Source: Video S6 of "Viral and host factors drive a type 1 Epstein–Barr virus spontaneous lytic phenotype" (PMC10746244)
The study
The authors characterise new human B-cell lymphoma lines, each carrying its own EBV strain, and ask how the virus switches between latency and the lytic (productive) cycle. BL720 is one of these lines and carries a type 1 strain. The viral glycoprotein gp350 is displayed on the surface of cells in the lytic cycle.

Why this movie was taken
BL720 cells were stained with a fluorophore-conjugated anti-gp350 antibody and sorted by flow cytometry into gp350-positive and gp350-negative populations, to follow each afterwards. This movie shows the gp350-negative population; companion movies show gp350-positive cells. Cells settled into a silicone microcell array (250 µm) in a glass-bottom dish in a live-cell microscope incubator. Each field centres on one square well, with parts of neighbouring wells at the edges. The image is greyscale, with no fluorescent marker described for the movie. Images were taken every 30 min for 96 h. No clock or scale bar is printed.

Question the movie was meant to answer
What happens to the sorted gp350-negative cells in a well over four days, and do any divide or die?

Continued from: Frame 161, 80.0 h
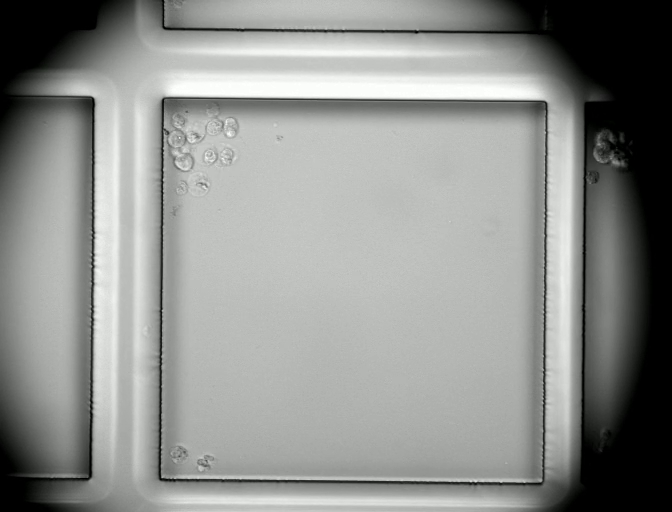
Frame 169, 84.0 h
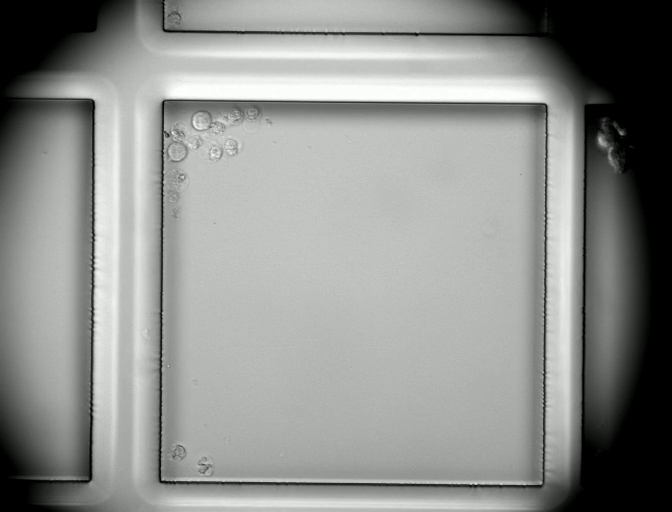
Active crawling has largely faded, and most bodies in the clump are now rounded and granular, with no visible division. About eleven bodies remain, including the ghost and its small companion, so the well gains nothing. Cells still shift by 5–20 µm, including along the upper wall between 83.5 and 84 h, but without the spindles and spiky fronts seen earlier. The ghost also moves to and fro along the left wall, so much of this motion is probably passive.

Membrane failure has reached the last-born pair, some 8 h after their birth. One, which held a clear vacuole at 80–81 h, bears a smooth pale blister beside a granular core by 81.5 h and still has it at 84 h; its sister is coarse and granular by 82 h. The blister neither spreads nor travels like a crawling cell, which favours ballooning over a lamella and suggests early lytic death.

Only two cells stand out as smooth and round, about 12–13 µm across from 80.5 h onward. More than three hours of rounding without cleavage argues against normal mitosis; they could be resting, swelling or arrested. The lower-corner remains persist. Viral lytic activity cannot be assessed.

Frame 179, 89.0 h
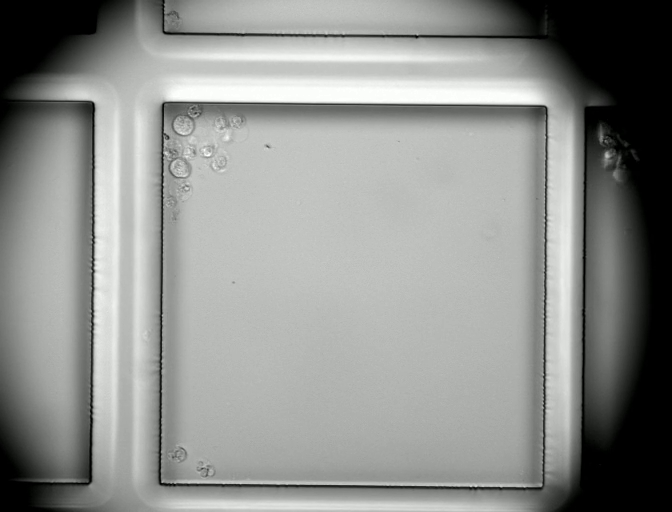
Two of the cells are clearly still active while their neighbours deteriorate, and no division is visible. The large, smooth cell near the upper wall becomes angular at 85–85.5 h, moves about 10–15 µm into the corner and rounds up by 86.5 h. The other becomes pointed at 86.5 h and oval at 87.5–88 h, then is blunter and more granular by 89 h. These changes need a working cortex, so I was wrong to suggest they might be arrested; both remain undivided, and the second looks slightly larger, from growth or swelling.

Most of the granular cells keep their relative places. The pale blister on the upper-wall cell, roughly 12 µm across, persists from 85.5 to 89 h, and another cell holds a wide halo around a compact centre. Such sustained, non-travelling halos favour lytic ballooning over lamellae. A small cell against the upper wall looks dark and compact, possibly condensing. About eleven bodies remain, including the ghost, so live numbers are probably falling. The cause of death, viral or culture stress, remains unresolved.

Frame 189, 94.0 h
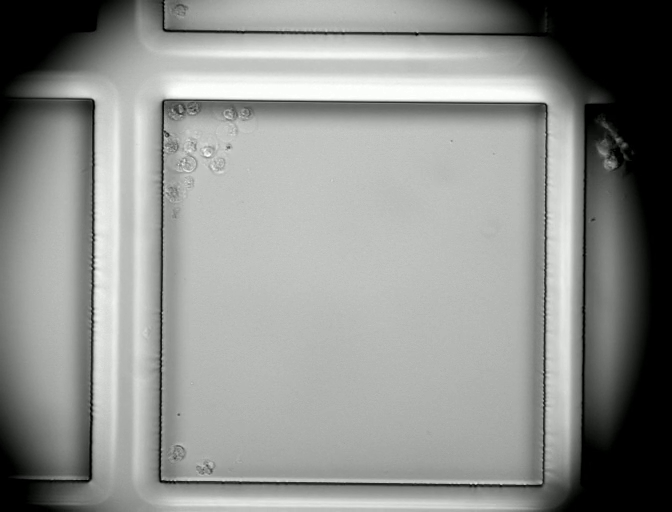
The last two active cells in this well now fail, each with a swelling membrane, and no division is visible. The large smooth corner cell stays round and clear-edged through 91 h. At 91.5–92 h its contents become coarse, its edge loses contrast and it swells from about 14 to 16 µm across. By 92.5 h it has collapsed to a compact body of about 10 µm, and at 94 h two small granular bodies sit there, one of them an older neighbour. Swelling before collapse points to membrane failure and lytic death rather than apoptotic condensation or cleavage; in other cells, such volume gain by sodium influx precedes necrotic rupture (PMC3513597). The other large cell shifts a few micrometres from the wall by 90 h, then its contents coarsen inside a paler rim, and by 93 h a broad pale balloon extends to one side. The upper-wall halos persist. About eleven bodies remain, so few or no live cells are likely.

In the well to the right, clumped cells keep changing places and outlines through 94 h. This argues against failure of the whole dish, leaving local stress, cell state or viral lytic entry as possible, unresolved causes. The lower-corner remains are unchanged.

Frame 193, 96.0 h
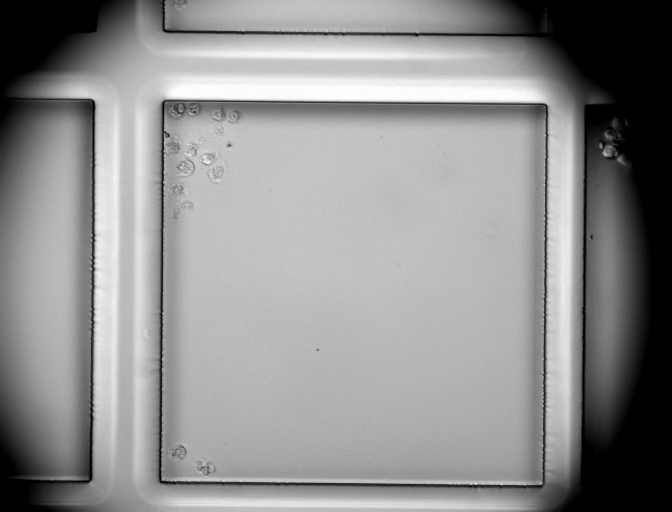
The cells in this well end the movie inert, while those in the well to the right remain active. None of the granular cells crawls, polarises or divides. Two beside the upper wall shift about 8 µm together by 94.5 h and then hold, and a pale body near the left wall slides roughly 15 µm over two hours without a leading edge, so drift is likelier than crawling. The wide halo near the upper wall is still faintly visible at 95.5 h and gone by 96 h, probably because a ballooned membrane collapsed. The large coarse-grained cell keeps its paler rim.

In the neighbouring well, cells bear spikes at 94.5 h and a pointed fan at 95.5 h, so their actin machinery still works.

Over four days, this group probably divided about seven times: once near 37 h, twice between 54 and 56.5 h, and four times between 69 and 73.5 h. Almost every cell then died. About eleven bodies remain beside the left wall, but none looks clearly viable. Growth was therefore real and later erased, and whether stress or late lytic entry ended it cannot be told without a viral marker.

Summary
BL720 lymphoma B cells combine amoeboid crawling, reversible adhesion, division and death, and in this gp350-sorted group death finally prevails. Of about seven founders, several fail early: one fragments by 1.5 h, another probably balloons to a granular core by 3 h, a third balloons beside the fragments, and one corner body never shows a protrusion. A fourth cell rounds up at 13.5 h, swells, stops crawling and is a ghost by 60 h. The others crawl at up to 2–3 µm/min, probably by actin protrusion and rear contraction, and gather with these remains in a clump by 29.5–33.5 h. About seven divisions are probable: one at 36.5–37 h, two between 54 and 56.5 h, and four between 69 and 73.5 h. A clump cell balloons at 67.5–68.5 h, about four newborn cells die between 73 and 76 h, and two more by 82 h. The last two fail at 90–92.5 h. By 96 h about eleven bodies remain beside the left wall, none clearly viable.

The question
The movie shows both division and death. A minority of the sorted cells survives, migrates and proliferates for three days, then nearly all die. The best division evidence is equal, half-volume pairs replacing round cells at 36.5–37, 69–69.5, 69.5–70 (after a bar like a metaphase plate) and 73–73.5 h; the two at 54–56.5 h and one at 70.5–71.5 h rest on counts and sizes. Intervals of about 17–20 h between the first rounds fit a lymphoma cell cycle, if the lineages are as inferred. No furrow was captured, because frames are 30 min apart. Death takes two forms: fragmentation of one founder, and ballooning with a collapsed granular core in most others. Body counts overstate live cells, since remains persist to 96 h. Latency, lytic entry and later gp350 expression cannot be read without a marker.

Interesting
1. Most newborn cells fail within hours to a day of the last divisions, while the neighbouring well stays active. This could mean local stress, inherited vulnerability or spontaneous lytic entry. A gp350-positive cell in companion Video S3 balloons in the same way at 2.5–4 h, yet a clump there is still crawling at 96 h, so neither ballooning nor survival alone tells the viral state. Imaging a BZLF1 reporter, live gp350 staining and a death dye, with and without a caspase inhibitor or a lytic-replication inhibitor, could separate these.

2. The live cells hold together yet keep trading places, and for many hours one tows a granular, apparently dead companion, suggesting weak homotypic adhesion that outlasts death. LFA-1 and ICAM-1 are candidates, as is CD226, which EBV induces on transformed B cells (PMC5705804). I am confident of the behaviour, not of the molecules. Blocking antibodies, and comparing clumped with isolated cells, would test the mechanism and any survival benefit.

3. Divisions come in bursts, two in 54–56.5 h and four in 69–73.5 h, as expected of one synchronous family, possibly descended from a single founder. Both sisters born at 69–69.5 h then die together near 73 h, which hints at an inherited state rather than independent accidents. Both readings are tentative because of overlap. Nuclear labelling, a cell-cycle reporter and imaging every few minutes would give true lineages.

